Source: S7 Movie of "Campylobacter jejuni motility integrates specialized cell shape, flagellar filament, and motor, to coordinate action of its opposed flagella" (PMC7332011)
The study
C. jejuni has a helical cell body and one flagellum at each pole. The authors label the flagella fluorescently and use high-speed video to ask how a cell swims with two opposed flagella, and what cell shape and filament composition contribute.

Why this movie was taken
To examine the helical geometry of the cell body and flagellar filament in swimming cells. It uses TIRFM (total internal reflection fluorescence), which excites only fluorophores close to the glass. The strain is probably the labelable flaA S397C strain treated as wild type; the caption states neither strain nor medium. Three panels show the same field: Cell (FM 4-64 membrane stain, false colour), Flagella (DyLight 488-maleimide on cysteine-bearing flagellin, false colour) and Merge (cell red, flagella green). The printed clock, in seconds, runs from 0.000 to 0.270, about 5 ms per frame. The whole three-panel image is 23.4 × 17.6 µm, so each panel is about 7.8 µm wide. No scale bar is seen.

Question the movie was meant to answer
What is the handedness of the cell body and of the flagellar filament, and how does each move during swimming?

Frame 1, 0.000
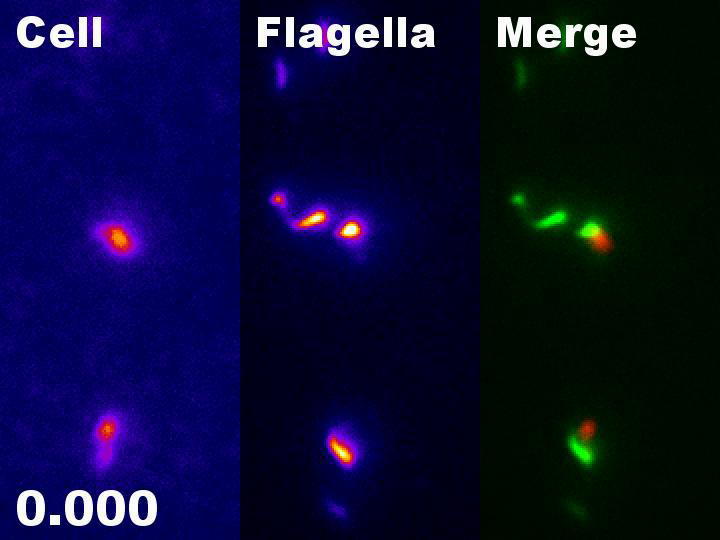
*Campylobacter jejuni* is a helical bacterium with a flagellum at each pole. Each flagellum is a passive helical flagellin filament spun by a motor in the envelope, and the body counter-rotates to balance the torque. Two opposed flagella should pull against each other; in other polar flagellates a filament can wrap around the body, which would let both push the same way. Body and filament handedness then matters, because it sets which rotation produces thrust and how easily a filament wraps and unwraps.

TIRF lights only the glass-facing side of each helix, so each turn appears as a short slanted stripe whose tilt reports handedness. In the upper cell, the filament shows three separate patches about 1.2–1.4 µm apart, roughly one helical pitch. The nearest abuts the FM 4-64-stained body, and the others extend beyond it. The middle stripe and the body patch slant in opposite directions, hinting at opposite handedness: left-handed filament, right-handed body, if the view is from the glass side and unmirrored. In the lower cell, a bright filament segment lies alongside the body, as a wrapped filament would, though one frame cannot prove wrapping. Rotation and swimming direction are not yet readable.

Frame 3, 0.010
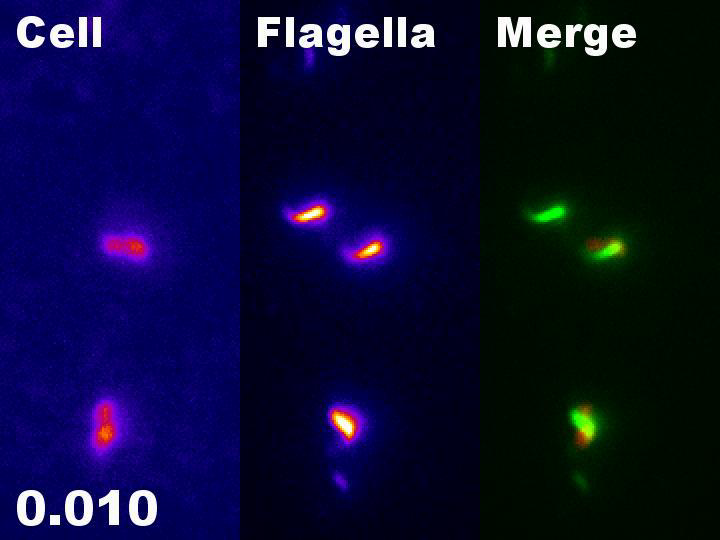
Both cells turn their helices quickly enough to change which turns lie against the glass within 5–10 ms, so rotation, not just drift, is rearranging the stripes. In the upper cell, the filament patch abutting the body disappears. A new stripe brightens farther along, across the FM 4-64-stained body, with the same tilt as the free stripe beyond it. In the lower cell, the filament stripe gives way to one higher on the body, briefly overlapping with it, and now crosses diagonally over the membrane signal. Repeated crossings in both cells strengthen the case for filament wrapped around the body, and the consistent tilt supports a left-handed filament.

The upper body now lies almost flat, so its right-handedness remains tentative; stripes about 2 µm apart also make the earlier one-pitch estimate uncertain. Both body signals shift roughly 0.3–0.5 µm away from the free filament, probably with that filament trailing, but rotation of the helical body could mimic this. Rotation sense remains ambiguous at this sampling.

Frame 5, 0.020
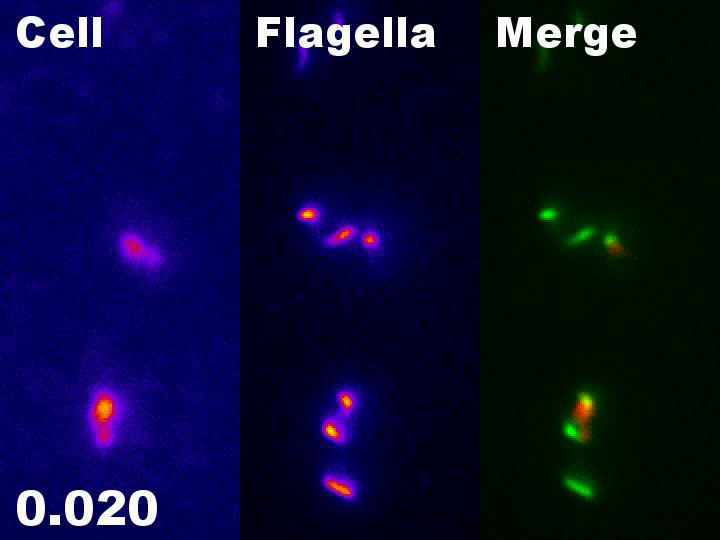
Both cells keep swimming with the free filament probably trailing. For a second interval, each FM 4-64-stained body shifts away from its free filament, by about 0.3-0.5 µm, though rolling still contributes. In the lower cell, the filament's body-crossing stripe slides toward the free end, the direction a wave should travel to push the body forward. Body contact with the glass shifts toward the front instead, so it is not simply co-moving with the filament; true rotation rates remain unresolved at 5 ms.

The lower cell now shows two filament crossings about 1.1 µm apart along one body, plus a free stripe beyond it, stronger evidence for one wrapped and one trailing filament. In the upper cell, a stripe emerges between the earlier two, so their roughly 2 µm gap probably skipped a turn lying off the glass. The clearly elongated stripes keep the left-handed tilt. The upper body slants the opposite way but lies close to its swimming axis, so its right-handedness is only weakly supported.

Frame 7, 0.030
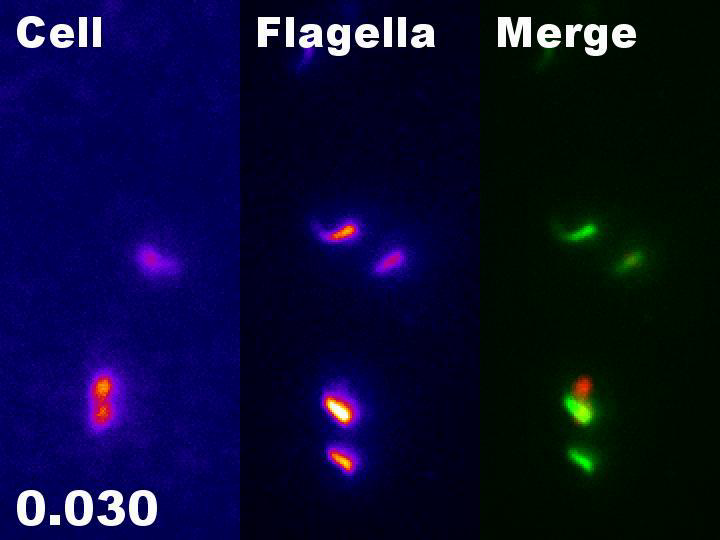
Both cells keep advancing with the free filament behind. In the lower cell, both ends of the FM 4-64-stained body have moved forward by 0.5–0.6 µm in 10 ms, which is hard to explain by rolling alone and implies roughly 50–60 µm/s.

The filaments turn without being carried along with the body. In the lower cell, the crossing that began at the leading pole broadens into a bright diagonal stripe and slips back slightly, leaving the front of the body uncovered. The free filament renews itself too: at 0.025 its old turn leaves on one side while the next enters nearer the body. This fits wrapped and trailing filaments both sending waves rearward, although reappearing turns could mimic such motion at 5 ms sampling. In the upper cell, the rearmost free turn fades at 0.025 and the next one ahead takes over, drifting slightly rearward while the body advances; a new stripe also brightens across the body. All elongated stripes keep the left-handed tilt.

The lower body now touches the glass in two places, both leaning faintly the opposite way, modest support for right-handedness. The gap between body-crossing and free stripes may span two filaments, so my earlier inference of a skipped turn is insecure.

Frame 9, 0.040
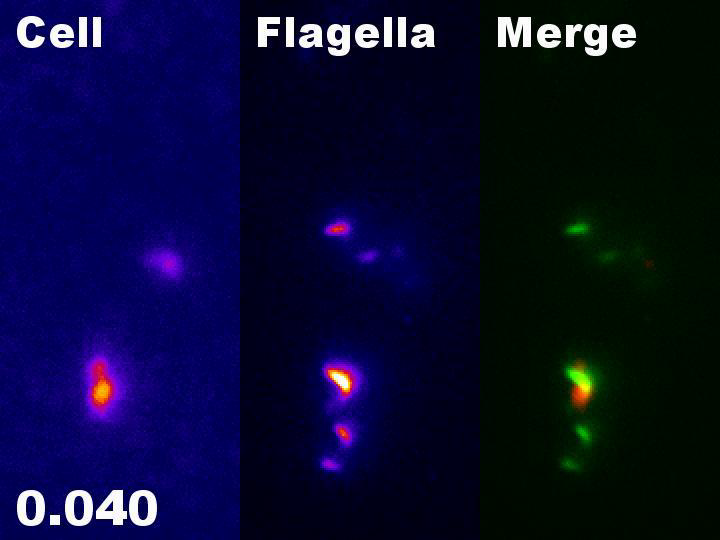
The lower cell now gives the first usable hint of rotation sense, and both of its filaments turn the same way. On each, the stripe facing the glass exits on one side while the next turn enters on the other, nearer the front; the body-crossing one then fills out into a full diagonal. Simple rotation of a left-handed helix, sending its wave rearward, would produce this: counter-clockwise seen from behind if the view is unmirrored. A wrapped and a trailing filament would then push together. Body-crossing handovers have come at 0.005, 0.020 and 0.035, and free ones at 0.025 and 0.040, so both filaments take about 15 ms per turn (near 65 Hz), though aliasing remains possible.

The body advances another 0.5 µm or so, while its main contact stays nearly fixed to the glass and another appears faintly ahead. Counter-rotation of a helical body could do that. The main contact leans opposite to the filament stripes at 0.035 and 0.040, as a right-handed body would, but the lean is slight.

The upper cell's body signal also shifts forward, but its filament crossing fades, probably as it lifts away or turns.

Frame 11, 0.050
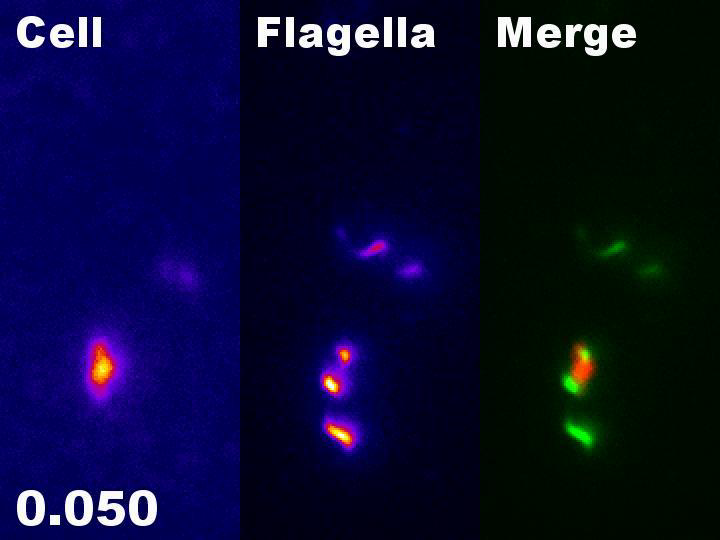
The lower cell repeats the sequence from the last note, strengthening the case that its left-handed filament turns send a wave rearward. The body-crossing turn stays a full diagonal until about 0.045, then leaves on one side toward the rear as the next turn enters on the opposite side, nearer the front. On the free filament, the entering turn fills into a diagonal and then persists. The body-crossing turn has again taken about 15 ms (near 65 Hz unless aliasing intervenes).

The body threads forward about 0.5–0.6 µm while its contacts hardly slide. A contact about 0.9 µm ahead brightens almost in place as the rear one fades, as expected if a right-handed body counter-rotates like a corkscrew. Both contacts lean about 20° opposite to the filament stripes, adding support for that handedness, though the lean is small and one cell's blurred lobes cannot prove it.

In the upper cell, the rearmost free turn fades while two nearer the body strengthen, about 1.3–1.5 µm apart. A faint curved link between the two rear patches suggests successive turns of one filament. Its body signal dims, probably lifting off the glass.

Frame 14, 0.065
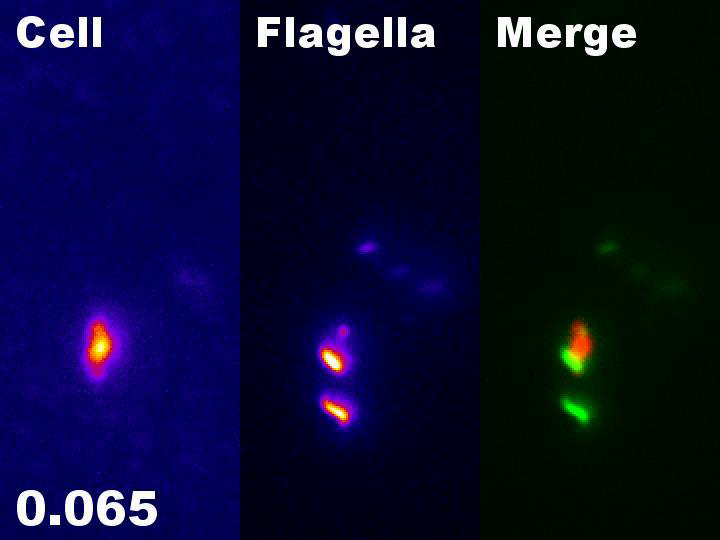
The lower cell completes one full cycle of both filaments in about 15 ms. On the body, a turn enters on one side near the front, fills into a diagonal, then exits rearward as the next enters; the free turn is also replaced once. Both therefore run near 65 Hz if not aliased. Matched turning suits a wrapped and a trailing left-handed filament pushing together.

The body advances about 0.7 µm (45–50 µm/s) while the stripes hold place or slip slightly rearward. With turns 0.8–1 µm apart, that is most of a pitch per turn, more than a flagellum usually achieves in water, so undersampling, or help from the helical body, is possible.

The front FM 4-64 contact that appears at 0.055 stays almost fixed to the glass through 0.065 as the body moves past it, and the rear one fades: corkscrew-like behaviour again. So far these contacts cycle at nearly the filament rate, and at 0.060 the waist between them lies where the filament crosses, so the wrapped filament could instead be holding the membrane off the glass there. Each contact leans opposite to the filament stripes, favouring a right-handed body.

The upper cell dims in both labels, probably leaving the evanescent field.

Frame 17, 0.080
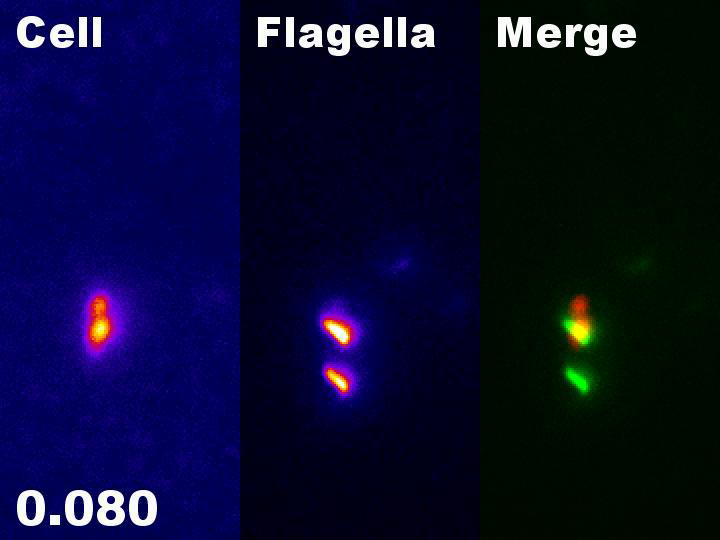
The lower cell repeats the cycle: the turn entering near its front becomes the full crossing at 0.070 as the old one exits rearward. The free turn hands over about 5 ms later, in the same sense. With tilt and crossing direction unchanged, a wrapped and a trailing left-handed filament pushing together remains the best reading, at roughly 60 Hz unless aliased.

Successive turns on either filament lie about 0.9–1.0 µm apart, but body-crossing and free stripes about 1.7 µm apart. That suits two filaments with separate phases, although one long filament lifted off the glass behind the cell is not excluded.

The body gains about 0.8 µm (near 50 µm/s), yet its front contact stays almost fixed, becoming the rear one as another appears about 0.7 µm ahead. The filament now crosses a bright FM 4-64 lobe, not the waist, so my idea that it lifts the membrane there looks wrong. Corkscrew-like counter-rotation regains support, and the brightest contacts lean about 20° opposite to the filament, again favouring a right-handed body.

The upper cell's membrane signal has almost vanished, probably as it leaves the evanescent field.

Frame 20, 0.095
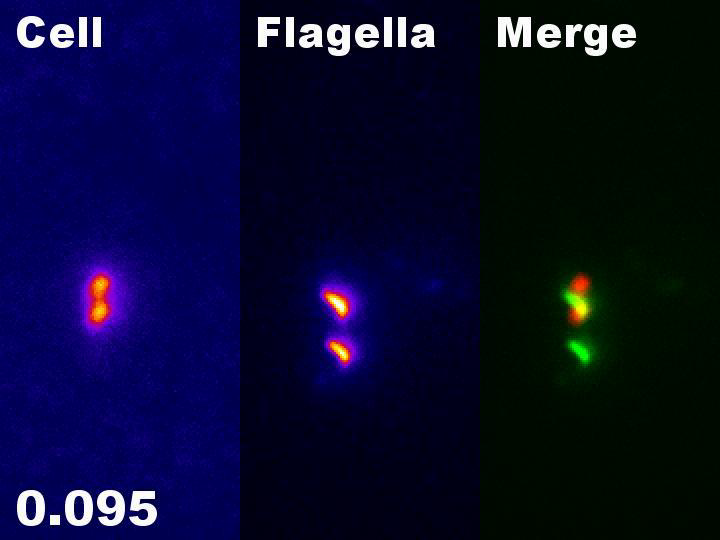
The lower cell runs through another matched propulsive cycle. The body-crossing turn splits at 0.085, with the old turn leaving on one side toward the rear and the new one entering opposite, about 1 µm nearer the front. The free filament makes the same handover at 0.090. Keeping this 5 ms lag over two cycles suggests both filaments turn in the same sense at nearly equal rates (about 50–67 Hz unless aliased), as expected if a wrapped and a trailing left-handed filament push together.

The cell advances about 0.7 µm, near 47 µm/s. Between handovers the filament stripes stay almost fixed to the glass or slip rearward by about 0.1 µm, so the cell threads past them. The front FM 4-64 contact likewise stays put and becomes the rear one, while another appears about 0.8 µm ahead. This supports a helical body counter-rotating like a corkscrew, and both lobes lean faintly opposite to the filament, again hinting at right-handedness.

The upper cell leaves only faint filament traces, so it adds no evidence.

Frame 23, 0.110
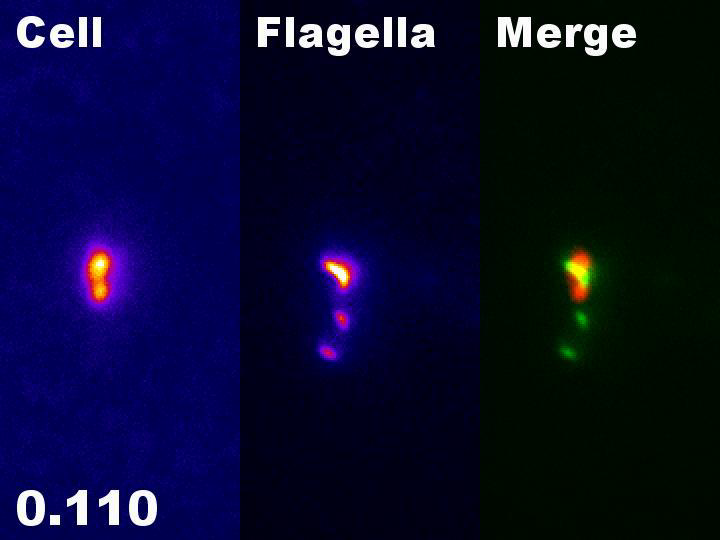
The lower cell completes another propulsive cycle, but its two filaments do not keep exactly the same lag. On the body, the old turn leaves on one side at 0.100 while the next enters opposite, about 1 µm nearer the front, and becomes a full diagonal by 0.110. The free filament hands over in the same sense only at 0.110, so its lag grows from 5 to roughly 10 ms, from about a third of a cycle to nearly half. Two motors turning independently at slightly different rates would explain this, though 5 ms sampling could exaggerate it. Same-sense turning of left-handed wrapped and trailing filaments remains the best reading.

The cell advances about 0.8 µm (near 55 µm/s), passing an almost stationary free turn. FM 4-64 contacts merge into one at 0.100, then separate, with the former front contact left behind. That fits corkscrew-like counter-rotation, but the change coincides with the body-crossing handover, so the wrapped filament may alter which membrane nears the glass. The contacts either stand nearly upright or lean opposite to the filament, never with it, which favours a right-handed body.

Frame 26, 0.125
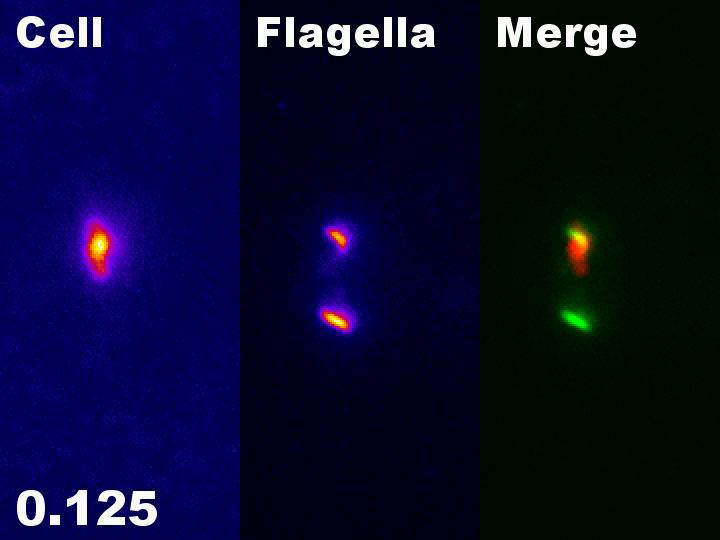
The lower cell keeps pushing with both filaments, now separated by a steady lag. On the free filament, the handover begun at 0.110 is complete by 0.115, and that turn then stays almost fixed to the glass. The body-crossing turn holds until 0.115 and hands over at 0.120 in the usual sense. The new turn, about 1.1 µm nearer the front, is a full diagonal by 0.125, while the free filament has not yet followed. The lag therefore stays near 10 ms rather than growing further, so continuing drift between two independent motors is not shown. Recent handovers about 20 ms apart put both filaments near 50 Hz, slower than at the start, unless aliased.

The cell advances 0.8–0.9 µm (near 55 µm/s), so it has not slowed with its filaments. Its front FM 4-64 contact stays nearly still and becomes the rear one as another appears about 0.9 µm ahead. Two contacts occur both with a full filament crossing (0.110) and during handover (0.120), so the wrapped filament probably does not dictate them. That strengthens the corkscrew-like reading of the body. The main contact keeps leaning about 15–20° opposite to the filament, supporting right-handedness.

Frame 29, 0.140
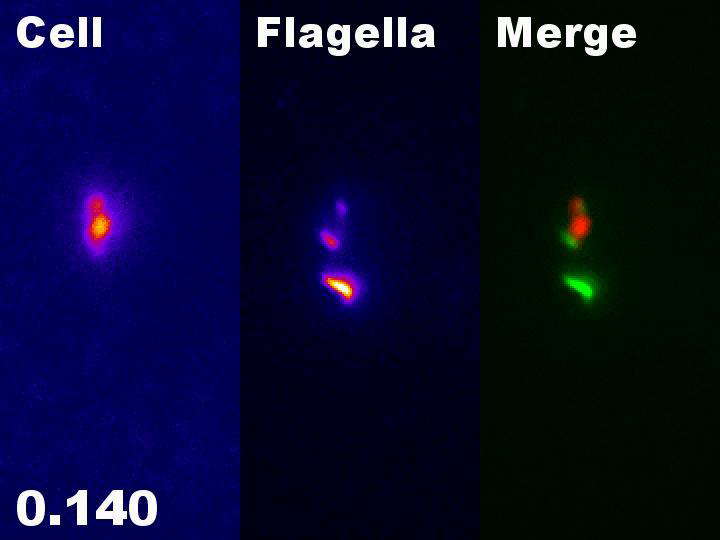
The lower cell keeps driving itself forward with both filaments, which appear to alternate steadily. The free filament hands over at 0.130, its old turn leaving on one side toward the rear as the next enters opposite, about 1 µm nearer the front. The body-crossing filament makes the same handover at 0.140. Each has taken about 20 ms since its last handover (near 50 Hz unless aliased), and the lag has stayed at about 10 ms, nearly half a cycle. Independent motors remain plausible, but the lag adds no evidence for them.

The cell advances about 0.8 µm (50–55 µm/s). The body-crossing turn holds still on the glass as the body threads past, so that turn, first near the front, ends toward the body's rear. A front FM 4-64 contact likewise brightens in place, then becomes the rear contact as another appears about 0.7 µm ahead, again fitting corkscrew-like counter-rotation. The brightest contact leans opposite to the filament at 0.130, 0.135 (most clearly) and 0.140, as a right-handed body would.

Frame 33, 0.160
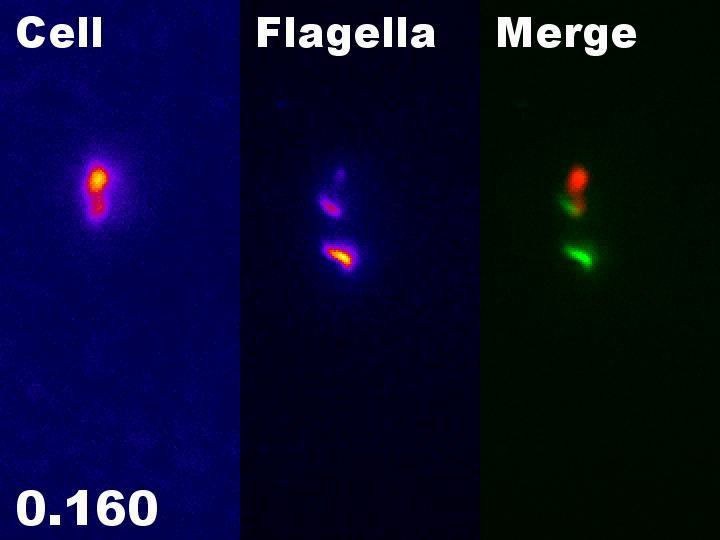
The lower cell completes one full propulsive cycle in 20 ms, and both filaments return to the phase they had at 0.140. The body-crossing turn that enters near the front fills into a diagonal by 0.150 and hands over again at 0.160. The free filament hands over at 0.150, in the same sense. That supports about 50 Hz for both, unless aliased, and a steady lag of nearly half a cycle.

The cell gains about 1.0 µm (near 50 µm/s), roughly one filament pitch per turn, as stripes stay almost fixed to the glass. Such low slip would be surprising in plain water; a polymer-thickened medium, the nearby glass, or thrust from the helical body could explain it, as could undersampling.

The body follows a different rhythm. Its front FM 4-64 contact brightens in place, then becomes the rear one at 0.155 as another appears about 0.7 µm ahead, roughly 15 ms after the last such change. At 0.160 the front contact is brighter, whereas at the same filament phase at 0.140 the rear one was. Contacts are therefore not simply set by the wrapped filament, which favours corkscrew-like body rotation. The main contact still leans about 15° opposite to the filament, supporting right-handedness without proving it.

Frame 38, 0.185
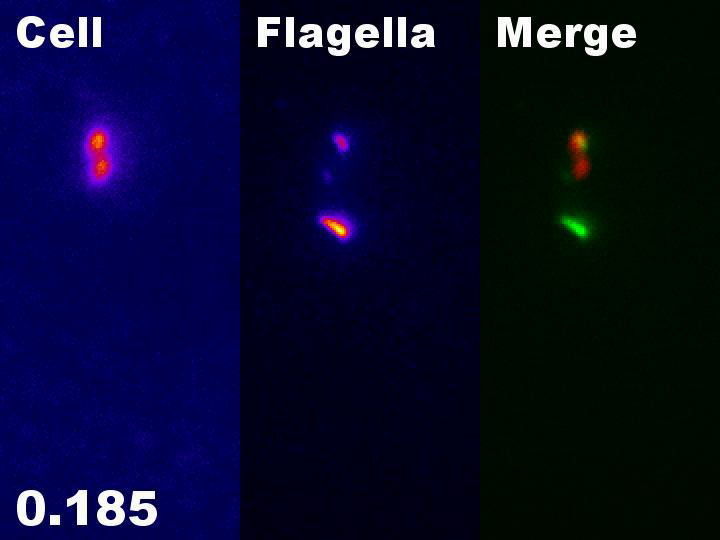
The lower cell completes another propulsive cycle with both filaments just under 50 Hz, unless aliased. The body-crossing turn that entered near the front at 0.160 is a full diagonal by 0.170, then gives way by 0.185 to one about 1 µm farther forward. The free filament hands over at 0.170, again 20 ms after its last. The lag stays near half a cycle.

The cell gains about 1.1–1.2 µm (45–50 µm/s), and its body repeats faster. FM 4-64 contacts merge at 0.165 and again at 0.180; each time the former front contact ends up at the rear, slightly behind where it was, with a new one 0.8–0.9 µm ahead. That 14–15 ms cycle suggests body rotation near 70 Hz. If the body counter-rotates, as torque balance requires, a rearward wave on both body and left-handed filament means opposite handedness: indirect support for a right-handed body that adds thrust. Each motor would then turn at nearly 120 Hz relative to the body. The brighter lobes agree, leaning 12–28° opposite to the filament, although fainter ones stand upright or lean the other way.

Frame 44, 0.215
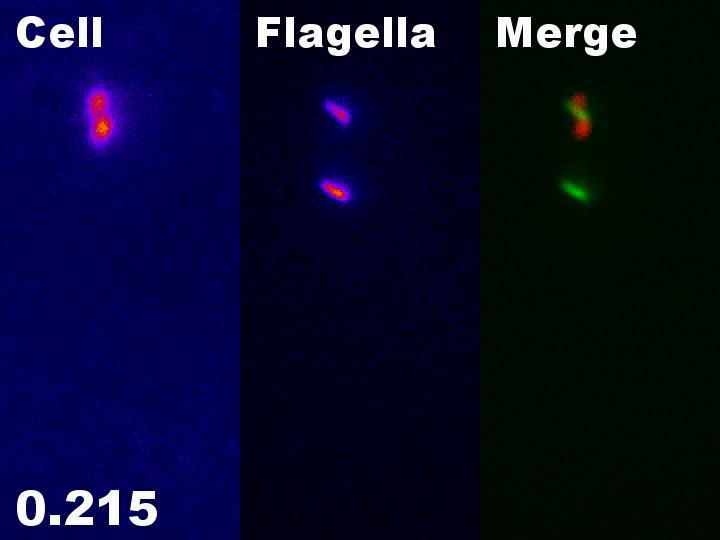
The lower cell keeps pushing with its wrapped and trailing filaments, but both now seem to turn more slowly. The free filament hands over at 0.195, its old turn leaving on one side toward the rear as the next enters opposite, about 1 µm nearer the front. The body-crossing filament does the same at 0.205. Both have the same phase at 0.210 as at 0.185, so a cycle takes about 25 ms (near 40 Hz unless aliased), with the lag still near half a cycle. The cell gains about 1.2 µm (just over 40 µm/s), so speed falls with filament rate and advance stays near one pitch per turn.

The body keeps its own 15 ms rhythm: FM 4-64 contacts merge at 0.195 and 0.210, each former front contact slipping back slightly to become the rear one. This repeats the evidence for a rearward body wave near 67 Hz. Individual lobes lean faintly opposite to the filament stripes around 0.200–0.205, modestly supporting right-handedness, though 5 ms sampling leaves both rates approximate.

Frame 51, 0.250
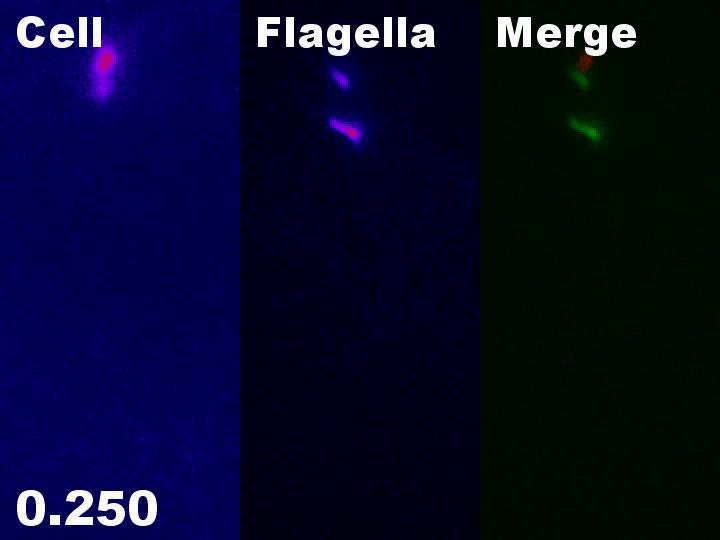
The lower cell keeps swimming at its reduced pace, with both filaments still turning slowly. The free filament hands over at 0.220 and 0.240, each time to a turn about 1 µm nearer the front, and the body-crossing filament hands over at 0.230, still nearly half a cycle apart. Successive turns on each are centred 23–25 ms apart (just over 40 Hz unless aliased), so the slowing seen by 0.215 persists. The cell gains about 1.0 µm by 0.240 (40–45 µm/s), still about one pitch per turn.

The body keeps its faster rhythm, near 65 Hz: FM 4-64 contacts merge at 0.225 and 0.240, and the former front contact becomes the rear one, 0.1–0.2 µm behind where it began. At 0.220 and 0.240 the filaments match but the body contacts differ, which again supports separate body rotation. The main contacts at 0.220–0.225 and 0.240 slant about 20° opposite to the filament stripes, strengthening right-handedness.

Both labels are now clearly dim by 0.250, probably as the cell lifts from the glass or nears the edge of illumination, though bleaching could contribute.

